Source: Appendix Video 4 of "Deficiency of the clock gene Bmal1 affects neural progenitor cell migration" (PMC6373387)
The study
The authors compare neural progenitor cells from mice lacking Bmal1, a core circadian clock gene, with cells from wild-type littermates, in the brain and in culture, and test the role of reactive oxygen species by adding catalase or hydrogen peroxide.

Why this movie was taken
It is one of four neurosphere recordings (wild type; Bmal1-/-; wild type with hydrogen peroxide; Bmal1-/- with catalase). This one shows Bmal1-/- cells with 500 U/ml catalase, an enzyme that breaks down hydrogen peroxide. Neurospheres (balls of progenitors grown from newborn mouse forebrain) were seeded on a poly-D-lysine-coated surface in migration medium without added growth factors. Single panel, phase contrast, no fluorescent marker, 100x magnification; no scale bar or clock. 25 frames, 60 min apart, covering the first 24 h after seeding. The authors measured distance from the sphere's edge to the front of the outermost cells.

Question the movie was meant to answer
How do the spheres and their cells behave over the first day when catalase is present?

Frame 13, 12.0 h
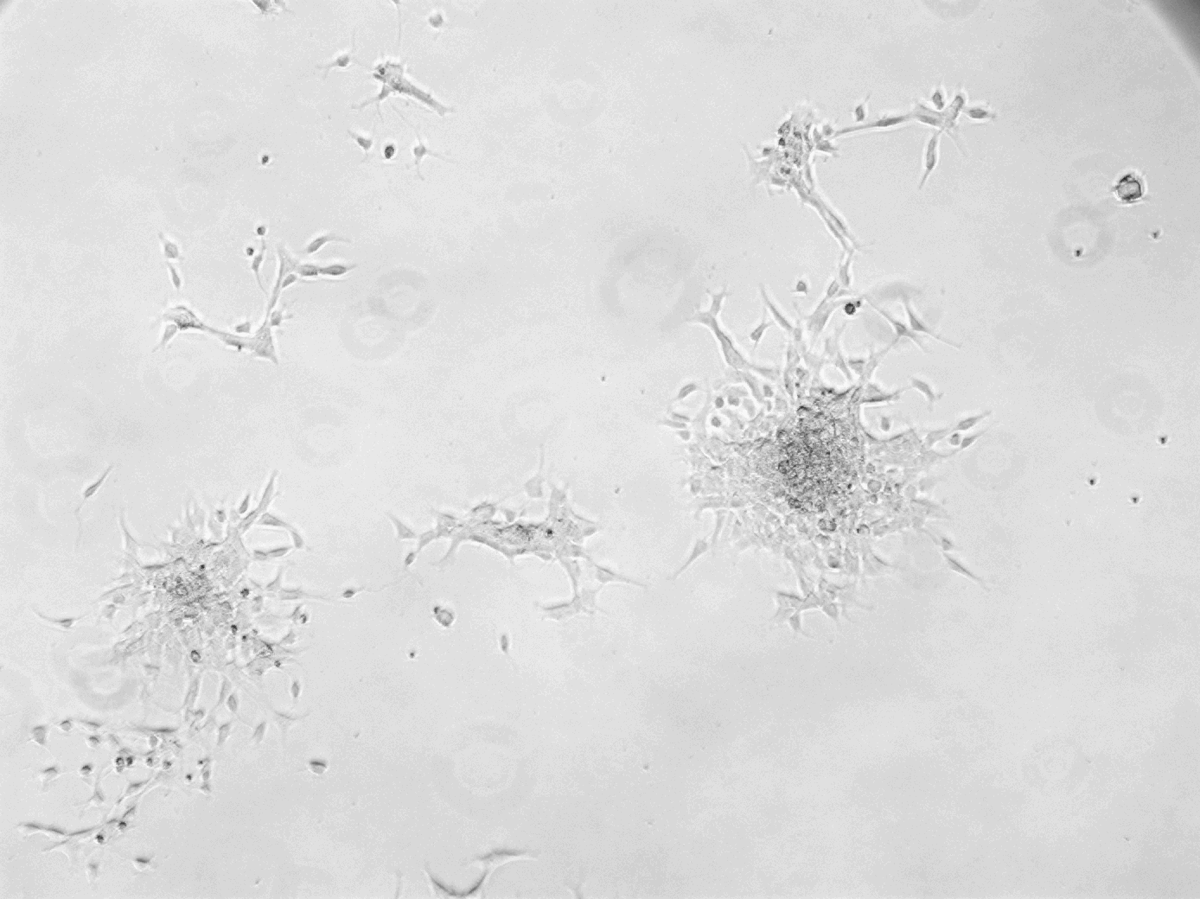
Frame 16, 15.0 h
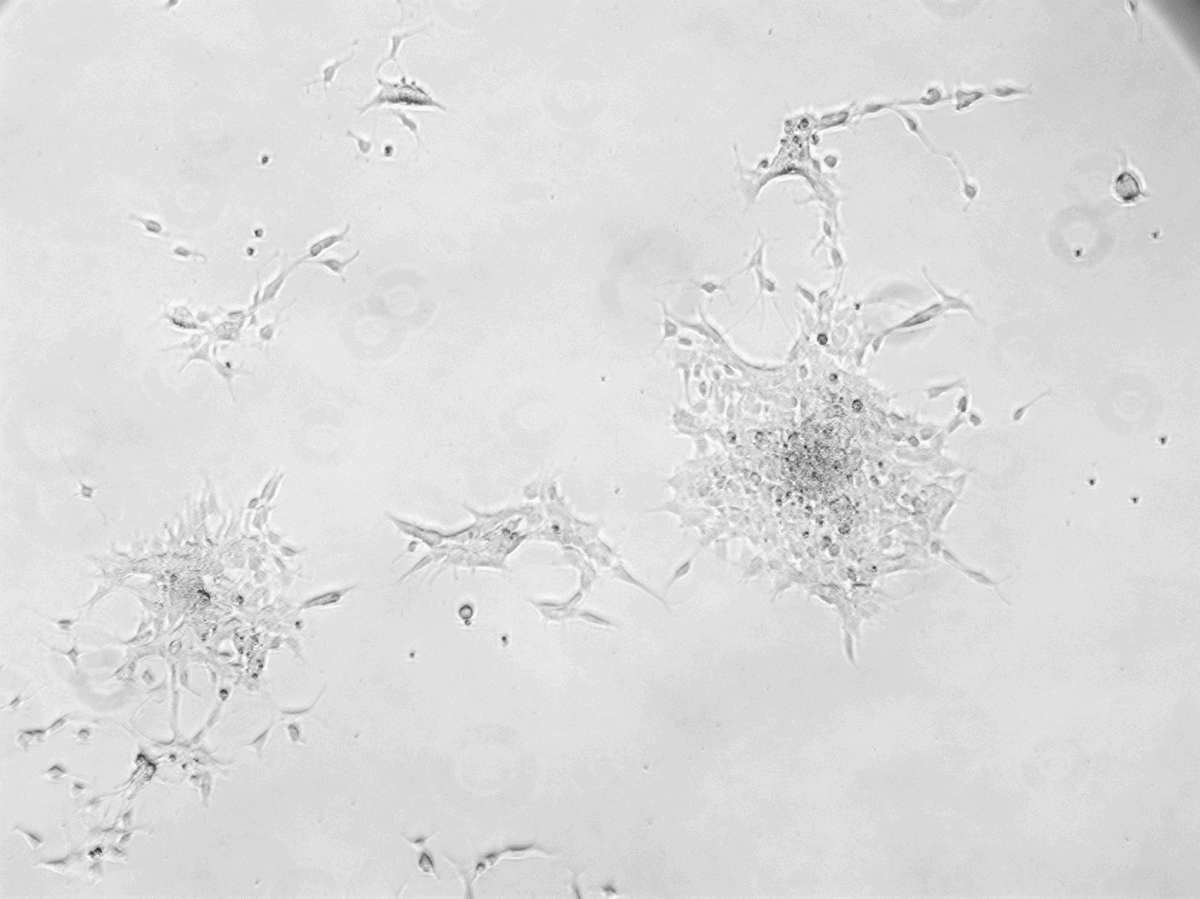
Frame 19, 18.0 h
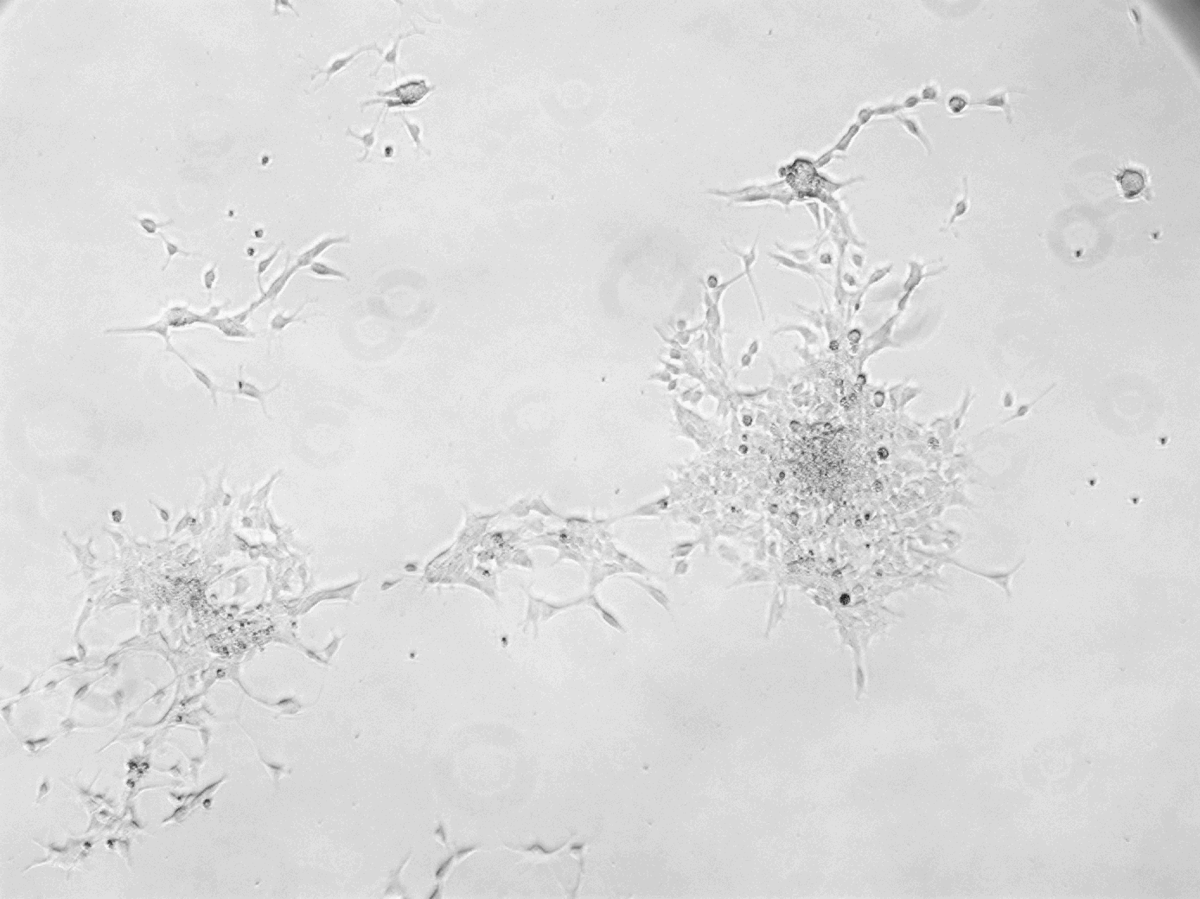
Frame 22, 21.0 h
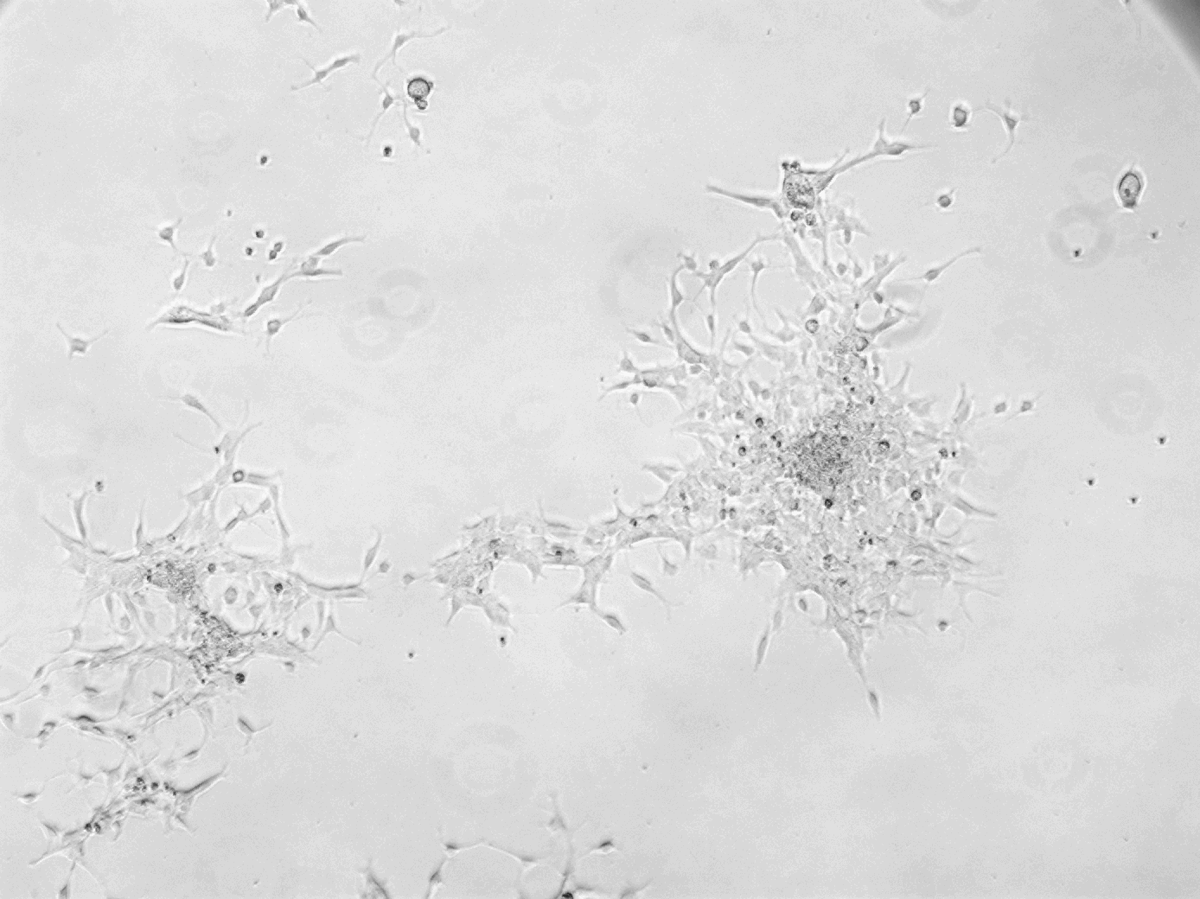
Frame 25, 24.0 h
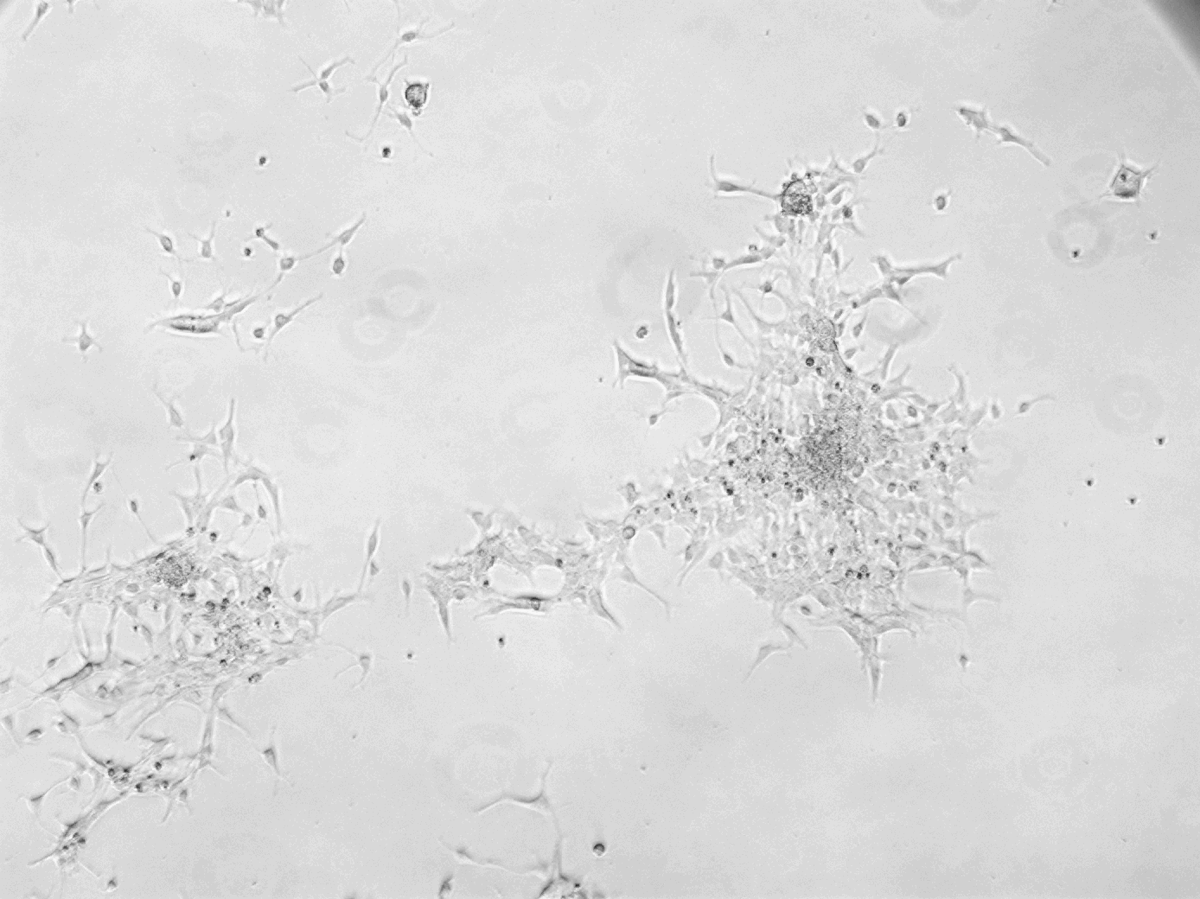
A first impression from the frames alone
Small dark rounded bodies appear almost in single file along the band within one hour. Seen: at 22 h the band has scattered rounded bodies. At 23 h the band is thinner and a row of small dark bodies lies along its axis toward the core; at 24 h they are still concentrated there but less linear. The notes record the accumulation, not the alignment or abruptness. Inference: cells under tension along a thinning strand may lose grip and round together, be squeezed out, or die; existing rounded cells may also be swept into line as the band contracts. A burst of aligned divisions is less likely but open.

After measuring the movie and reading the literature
Small dark bodies briefly form a line
In one hourly picture of one movie, about a dozen tiny dark bodies lie in a rough line along a bridge between two neural progenitor colonies; they are the size of debris or fragments of dying cells, and whether anything lined them up is untested.

What could not be shown comes first. Three tests that the claim needs, a death marker, a measure of tension and faster imaging, do not exist for this movie. Back-tracking between hourly frames was tried and failed: 15 of 16 bodies at 22 h can be paired with bodies at 23 h, but shuffled positions pair just as well. Thinning of the bridge was not confirmed.

What is seen is one row in one frame. At 23.0 h (frame 24) about a dozen small dark bodies lie along the bridge between the middle colony and the largest one. Within 8 px of the line there are 4 bodies at 22 h, 12 at 23 h and 9 at 24 h; across the whole band, 16, 22 and 24. The on-line rise at 23 h holds for 12 of 12 detector settings. So the row is partly arrival and partly rearrangement, and several bodies were already near the line at 22 h.

Is it more than chance? Searching the whole sheet, frame 24 stands out with 12-13 bodies against null maxima of 9-11 for narrow strips, though a wider strip ties with the null maximum and a shorter one is borderline. A stricter null that keeps the bodies crowded in the band gives p 0.03-0.07, and the frame was chosen because it looked like a row. The alignment is therefore suggestive, not firm.

The bodies are small. Fourteen of 15 measure 2.5-4.8 px, like the debris specks on the dish (4.1-5.4 px) and smaller than three larger round bodies beside them (7.0-7.8 px). That disfavours whole cells rounding up under tension, and aligned divisions. Debris and fragments of dying cells fit best; death itself, and any gathering by the strand, are inferred. An idea from my first version, that larger bodies broke into smaller ones at this hour, is withdrawn because mean size varies as much in other hours.

No comparable row appears in 42 other frame-fields, including three other movies, although looser groups on strands occur there. Nothing can be said about catalase or Bmal1.

In the passages read, the source paper does not mention the row. Its Fig. 6a catalase panel matches this field at 24 h and shows scattered dark bodies on the bridge but no line. The nearest paper opened shows neural-stem-cell-derived astrocytes gathering corpses and debris. What remains new is a brief, marginally straight arrangement of an ordinary kind of debris.

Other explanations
1) Chance line-up of the same debris in a narrow, crowded band: about 0.27. For: one frame, preselected, p 0.03-0.07 under the band null, tie with the null maximum for the widest strip. Against: on-line count triples in one hour (12 settings of 12 rise).
2) One or two long dying cells or processes beading in place: about 0.1. For: small bodies in a line, brief. Against: 40 px gap, uneven spacing, no thread resolved, no specific size drop.
3) Living cells under tension rounding together: about 0.05. Against: bodies too small for whole round cells; thinning not robust. Tension was not and cannot be measured here.
4) Focus or contrast change: about 0.04. Against: specks unchanged; but specks lie on the dish, so a local height change of the sheet is not excluded.
5) Aligned divisions: about 0.02. Against: size; no daughter pairs recognised by eye at 24 h.

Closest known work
Nearest opened: PMC3312890 (by keyword). In cultures from mouse neural stem cells, astrocytes gather and engulf corpses and debris in time-lapse. Same: debris concentrated by neural-lineage cells. Differs: scratch injury, older differentiated cultures, no straight row on a bridge in the passages read. Left as new: only the momentary straightness, in 1 frame of 1 movie, which is statistically marginal.
PMC4490561 (opened by keyword): beads-on-a-string protrusions of apoptotic monocytes shedding small bodies. Differs: monocytes; not found in the neuronal cells they tested.
PMC10112887 (opened for four terms, only a reference-list hit): model of extrusion in cell layers; nothing comparable seen.
PMC7810754 (abstract only): apoptotic extrusion in epithelia; different system.
Nine searches returned no line of corpses on a neurosphere bridge.

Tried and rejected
Focus change: no change in dish specks. Stage drift: about 1 px. Pure chance: unlikely under the sheet-wide null but not excluded under the band null. Band thinning by local texture: too noisy. Automatic linking: uninformative, though 4-5 of 5 static specks are found again in each frame. Size drop as a sign of fragmentation, used in my first version: withdrawn after a check. Whole-cell rounding and division: disfavoured on size. Cannot be run here: death marker, tension, laser cut, faster imaging.

